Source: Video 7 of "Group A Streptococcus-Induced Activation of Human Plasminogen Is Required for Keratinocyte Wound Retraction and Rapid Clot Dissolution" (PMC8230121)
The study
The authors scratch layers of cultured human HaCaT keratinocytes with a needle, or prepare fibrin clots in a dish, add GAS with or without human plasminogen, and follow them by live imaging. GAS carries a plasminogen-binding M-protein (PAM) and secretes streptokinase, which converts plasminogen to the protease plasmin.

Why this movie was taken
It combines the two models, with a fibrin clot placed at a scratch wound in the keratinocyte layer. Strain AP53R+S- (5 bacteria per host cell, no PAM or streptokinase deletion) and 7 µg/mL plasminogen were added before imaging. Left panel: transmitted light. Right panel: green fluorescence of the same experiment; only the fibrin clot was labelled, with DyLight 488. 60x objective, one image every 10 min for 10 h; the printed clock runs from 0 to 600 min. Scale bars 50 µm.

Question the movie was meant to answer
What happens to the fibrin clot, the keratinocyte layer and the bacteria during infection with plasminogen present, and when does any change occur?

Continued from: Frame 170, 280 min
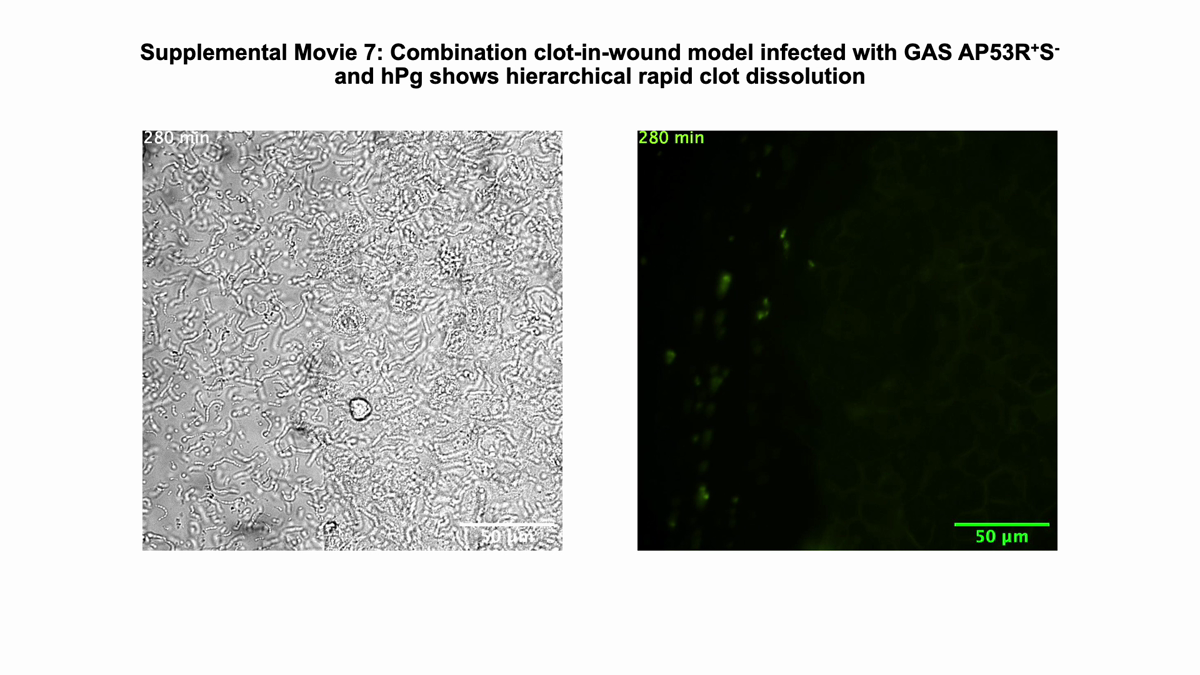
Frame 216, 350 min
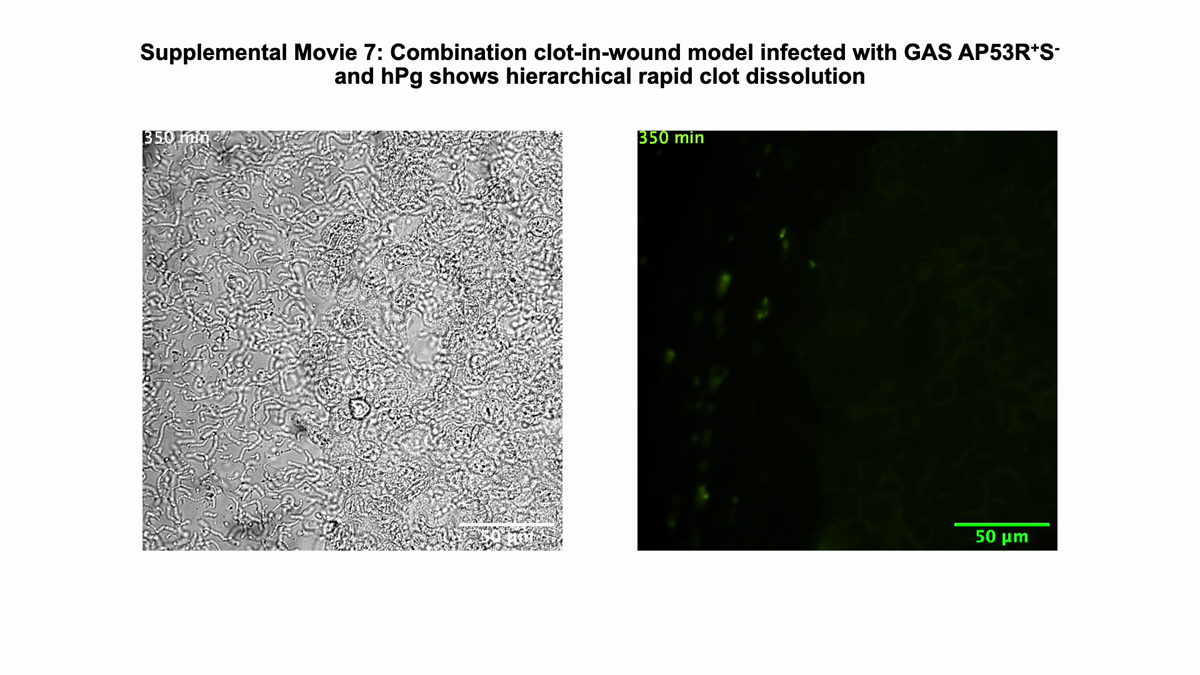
GAS reaches its peak cover at this wound, and the keratinocytes beneath look increasingly injured. Chains thicken over both regions until about 300 to 320 min. Cover over the cells then stays near its peak, while over the former clot it begins to slip by 350 min, leaving looser chains with open ground between them. Space limits, slower growth or chains lifting off could explain this.

From about 300 min, oval, sharply outlined granular bodies show between the chains, roughly one per cell and fixed in place. They are probably keratinocyte nuclei with clumped contents rather than bacterial patches, and nuclei standing out like this fit cells that are dying or leaky but still attached, though no viability dye tests it.

A smooth patch behind the wound edge comes back into view at about 310 min and is clearer by 350 min. It lies where the gap in the sheet has been since the start, and it gives less fluorescence than the cells around it, so GAS cover over it is thinning rather than a new hole opening. Faint cell outlines persist in fluorescence, and the sheet's margin has not clearly retreated. The compact fibrin aggregates remain. Widespread cell loss therefore still lags clot lysis, by at least four hours.

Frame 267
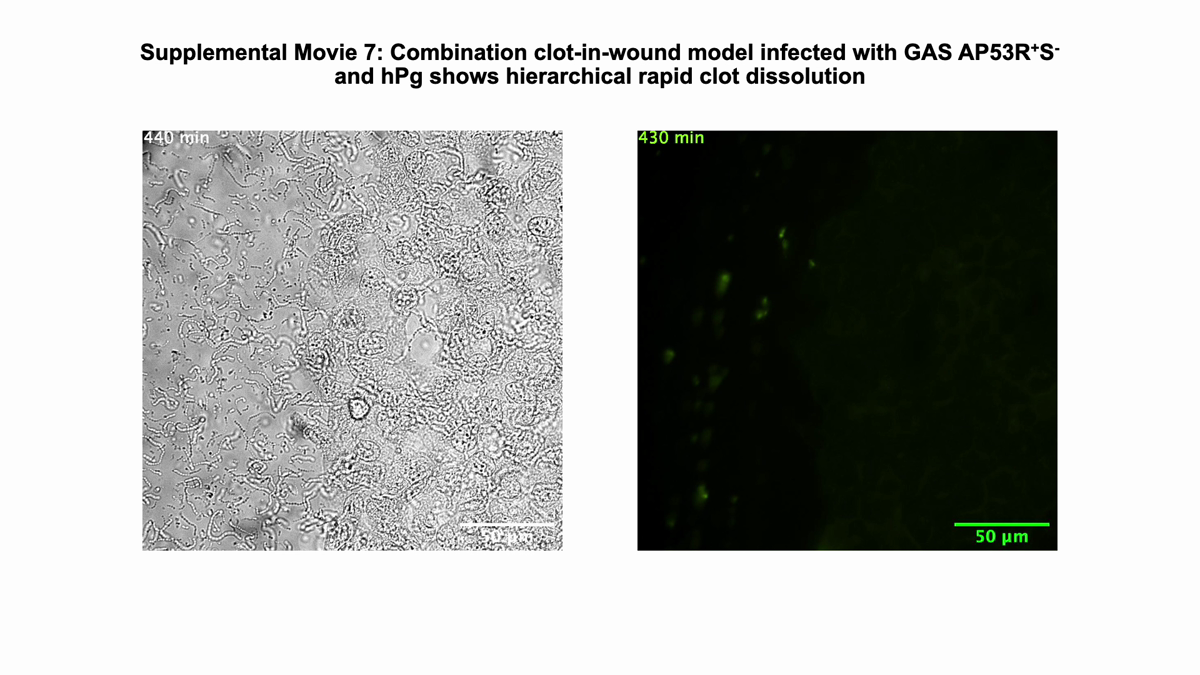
GAS cover is now thinning, so the expansion has ended at the wound surface, while the keratinocytes uncovered beneath look stressed but remain in place. Over the former clot, chain cover falls by about half by 380 min and chains look shorter and thinner by about 390 min, leaving open ground and tiny fragments; it then levels off toward 440 min. Nutrient depletion and acid could stop growth while chains break up, lyse or lift off, though a slight focus shift could add to their thinner look.

Over the cells, loss is slower and less complete, consistent with better retention there. The granular oval nuclei become plainer as chains clear. A smooth, round profile with a sharp rim bulges from the wound edge from about 370 to 400 min and stays there, and similar profiles appear among the cells by 440 min. These fit swollen or blebbing keratinocytes, probably from bacterial toxins or the spent medium. The smooth patch behind the edge is different: it stays darker than the cells in fluorescence, as expected of the old gap, and chains repeatedly cover and expose it.

The sheet's faint fluorescent margin and outlines hold, so damage is not yet mass detachment. The resistant fibrin aggregates persist.

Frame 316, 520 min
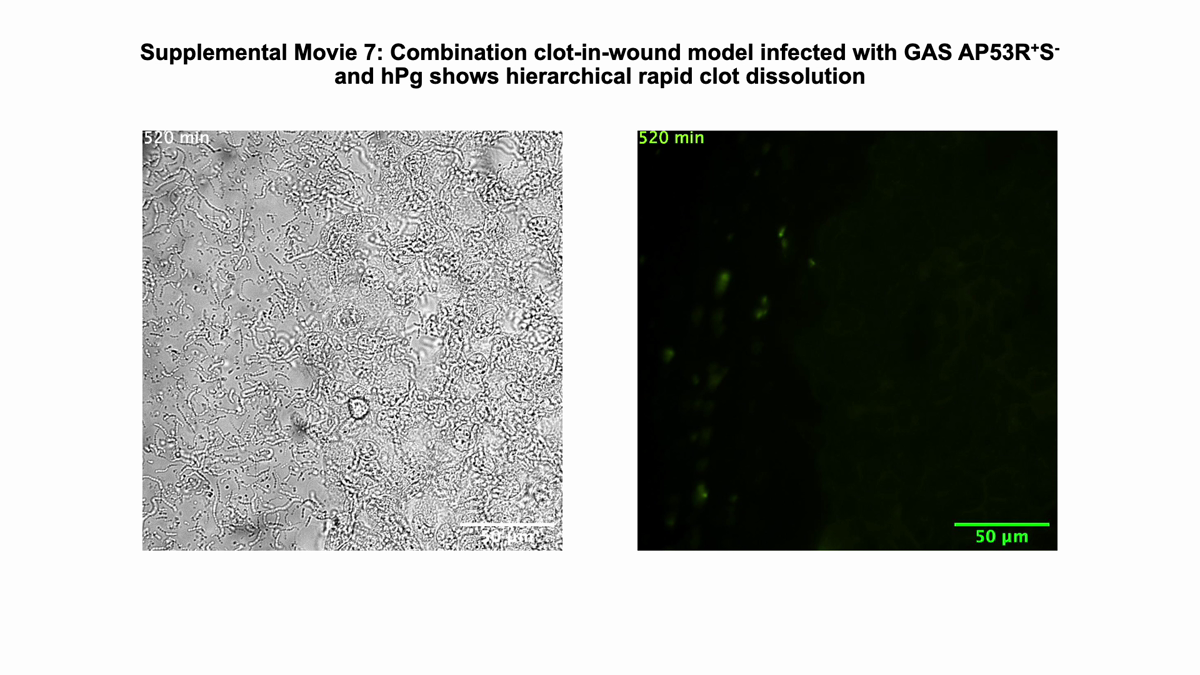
The infected wound has reached a near-plateau: GAS cover neither recovers much nor keeps thinning, and the injured keratinocyte sheet stays attached. Over the former clot, chains change place between images, but their sparse cover and the scatter of short fragments are much the same at 440 and 520 min. Growth has probably largely stopped as nutrients run down and acid builds up, although division balanced by lysis or lift-off would look similar.

The granular oval nuclei among the keratinocytes hold their positions, so injury has not become shedding, and the rounded bleb at the wound edge persists. The smooth patch behind the edge is repeatedly covered and exposed by blurred chains while those on the dish stay sharp. These chains therefore probably bridge the old gap at the height of the surrounding cells, and its low fluorescence continues to mark it as a hole in the sheet.

Cell outlines in fluorescence weaken further, perhaps through bleaching or membrane damage, yet the sheet's margin does not retreat. The compact fibrin aggregates also remain, almost seven hours after bulk clot loss.

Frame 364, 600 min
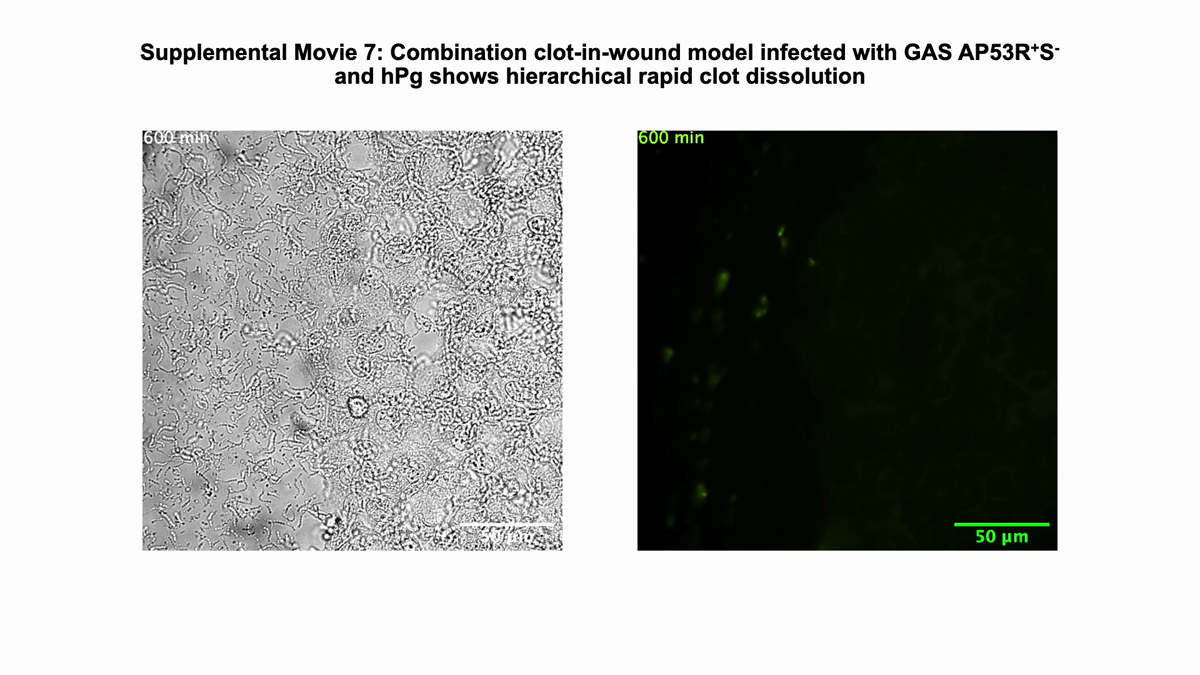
Keratinocyte injury persists and may be spreading slowly, yet the sheet ends the movie still attached. Several smooth, rounded profiles now stand among the cells and at the wound edge, with GAS chains packed around them. Those that bulge with a rim favour swollen or blebbing cells, probably from bacterial toxins and spent medium. The oval patch behind the edge is clear again; it coincides with the gap present from the start, and its sharper dark outline in fluorescence could mean slight widening, but no new large hole opens. Faint cell outlines weaken further in fluorescence, but the sheet's margin does not retreat by more than a few micrometres.

Over the former clot, sparse and fragmented GAS chains hold at much the same cover, so the plateau continues with little net growth or loss. Deeper in the sheet, GAS instead piles into thick, partly out-of-focus clumps, consistent with better retention on cells.

The compact fibrin aggregates survive to the end, dimmer but in place. The clot thus failed between about 90 and 120 min. Edge keratinocytes contracted as it went, one blebbed from about 210 to 220 min and nuclei stood out from about 300 min, but injury never became mass detachment. Without a plasminogen-free comparison here, plasmin's part in the cell injury stays open.

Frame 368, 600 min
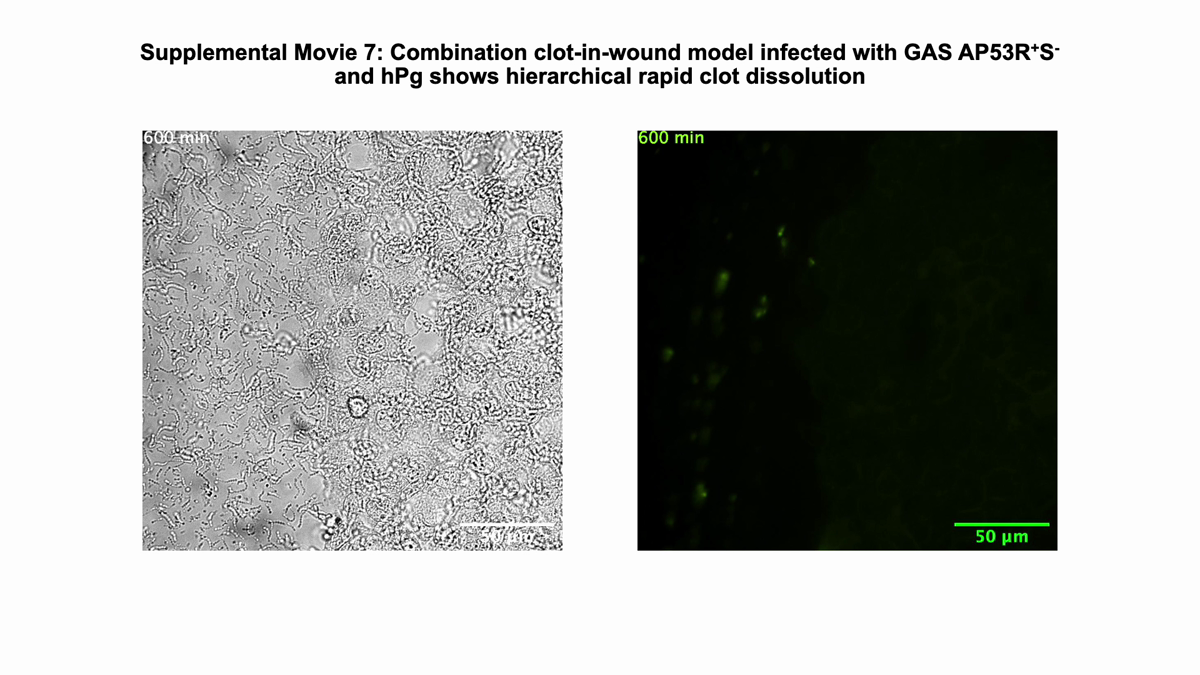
The system has not moved on: the clock still reads 600 min, and every GAS chain, keratinocyte and fibrin aggregate is unchanged, so this is the final time point held on screen. It cannot show that cell injury or the bacterial plateau has ended.

The end state stands as described. The granular bodies are about 12-15 µm across, oval, sharply outlined and spaced roughly one per cell, as expected of keratinocyte nuclei with clumped contents. Nuclei standing out like this would fit cells that are dying or leaky but still attached, though no viability dye was used to test it. The smooth patch behind the edge is as featureless as bare dish, gives less fluorescence than its neighbours and sits where the sheet was already open at 0 min, so it is a lasting gap rather than a swollen cell.

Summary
GAS streptokinase activates human plasminogen, and the resulting plasmin can cut fibrin; PAM is known to hold plasmin on the bacteria. At 0 min a continuous fibrin mesh covers the wound and wraps the edge keratinocytes, and a few GAS chains are already present. Chains lengthen and accumulate while the mesh largely holds to 80 min. Border and interior weaken by 90 min, most bulk fibrin disappears by 100 min, and fibrin against the cells is nearly gone by 120 min, with last traces almost lost by 130 min. This abruptness suggests self-reinforcing lysis: cut fibrin is known to bind more plasminogen (PMC3891004).

As the clot goes, the edge cells it wrapped become compact, but the rest of the sheet stays spread and joined. GAS expands visibly from 170 min, nearly carpets the cells by 280 min, peaks at about 300 to 340 min, then halves over the former clot by 380 min and levels off, probably as medium is spent. An edge keratinocyte blebs from about 210 to 220 min and nuclei stand out from about 300 min, yet the sheet remains attached at 600 min.

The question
The movie answers the clot part clearly: fibrin is lost between about 90 and 120 min, first at the free border and last against the keratinocytes (80 to 120 min frames). Persistent label on the aggregates rules out bleaching or defocus as the main cause. In the study's companion movies, a clot with GAS and plasminogen also dissolves abruptly, at about 120 to 140 min, while fibrin strands with GAS alone remain at 600 min, which supports a plasminogen-dependent cause. The bacterial part is also fairly clear: GAS colonises, expands, then falls to a plateau over the former clot (190, 280, 440 and 600 min).

The keratinocyte part is answered only partly. The sheet outlasts the clot without mass detachment; its margin holds to within a few micrometres, and the smooth patch behind the edge is a gap present from the start. In the companion wound without a clot, GAS with plasminogen makes the sheet retract strongly, mostly after about 400 min, and GAS alone does not. Why this sheet holds is therefore open: fibrin may divert plasmin, or this one small field may not be typical. Bacteria obscure the cells from 280 min, and no control with both clot and cells shows whether plasmin or bacterial toxins caused the blebbing.

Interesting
1. Cell-associated fibrin outlasts the bulk clot by 10 to 20 min. Anchorage, thickness or keratinocyte plasmin inhibitors could protect it. I am confident of the delay, not the cause. Adding plasmin directly, with PAI-1 or integrins blocked and clot thickness measured, would separate these.

2. Compact labelled aggregates survive ten hours, though they dim by about half. They lie in rows roughly parallel to the wound edge and match dark specks on the dish, so they could be dense fibrin or scratch debris that took up label, out of plasmin's reach; in a wound, such remnants might shelter bacteria. Their survival is clear, their identity is not. Fibrin-specific staining, and clots made without factor XIIIa activity, would test this.

3. GAS persists more densely on keratinocytes than on the former clot area, where chains later thin and fragment. Binding to cells, or nutrients leaking from injured ones, could sustain it. I am fairly sure of the difference, but settling and drift confound it. Labelled GAS with viability dyes, washing and medium replacement would distinguish adhesion from local growth or survival.

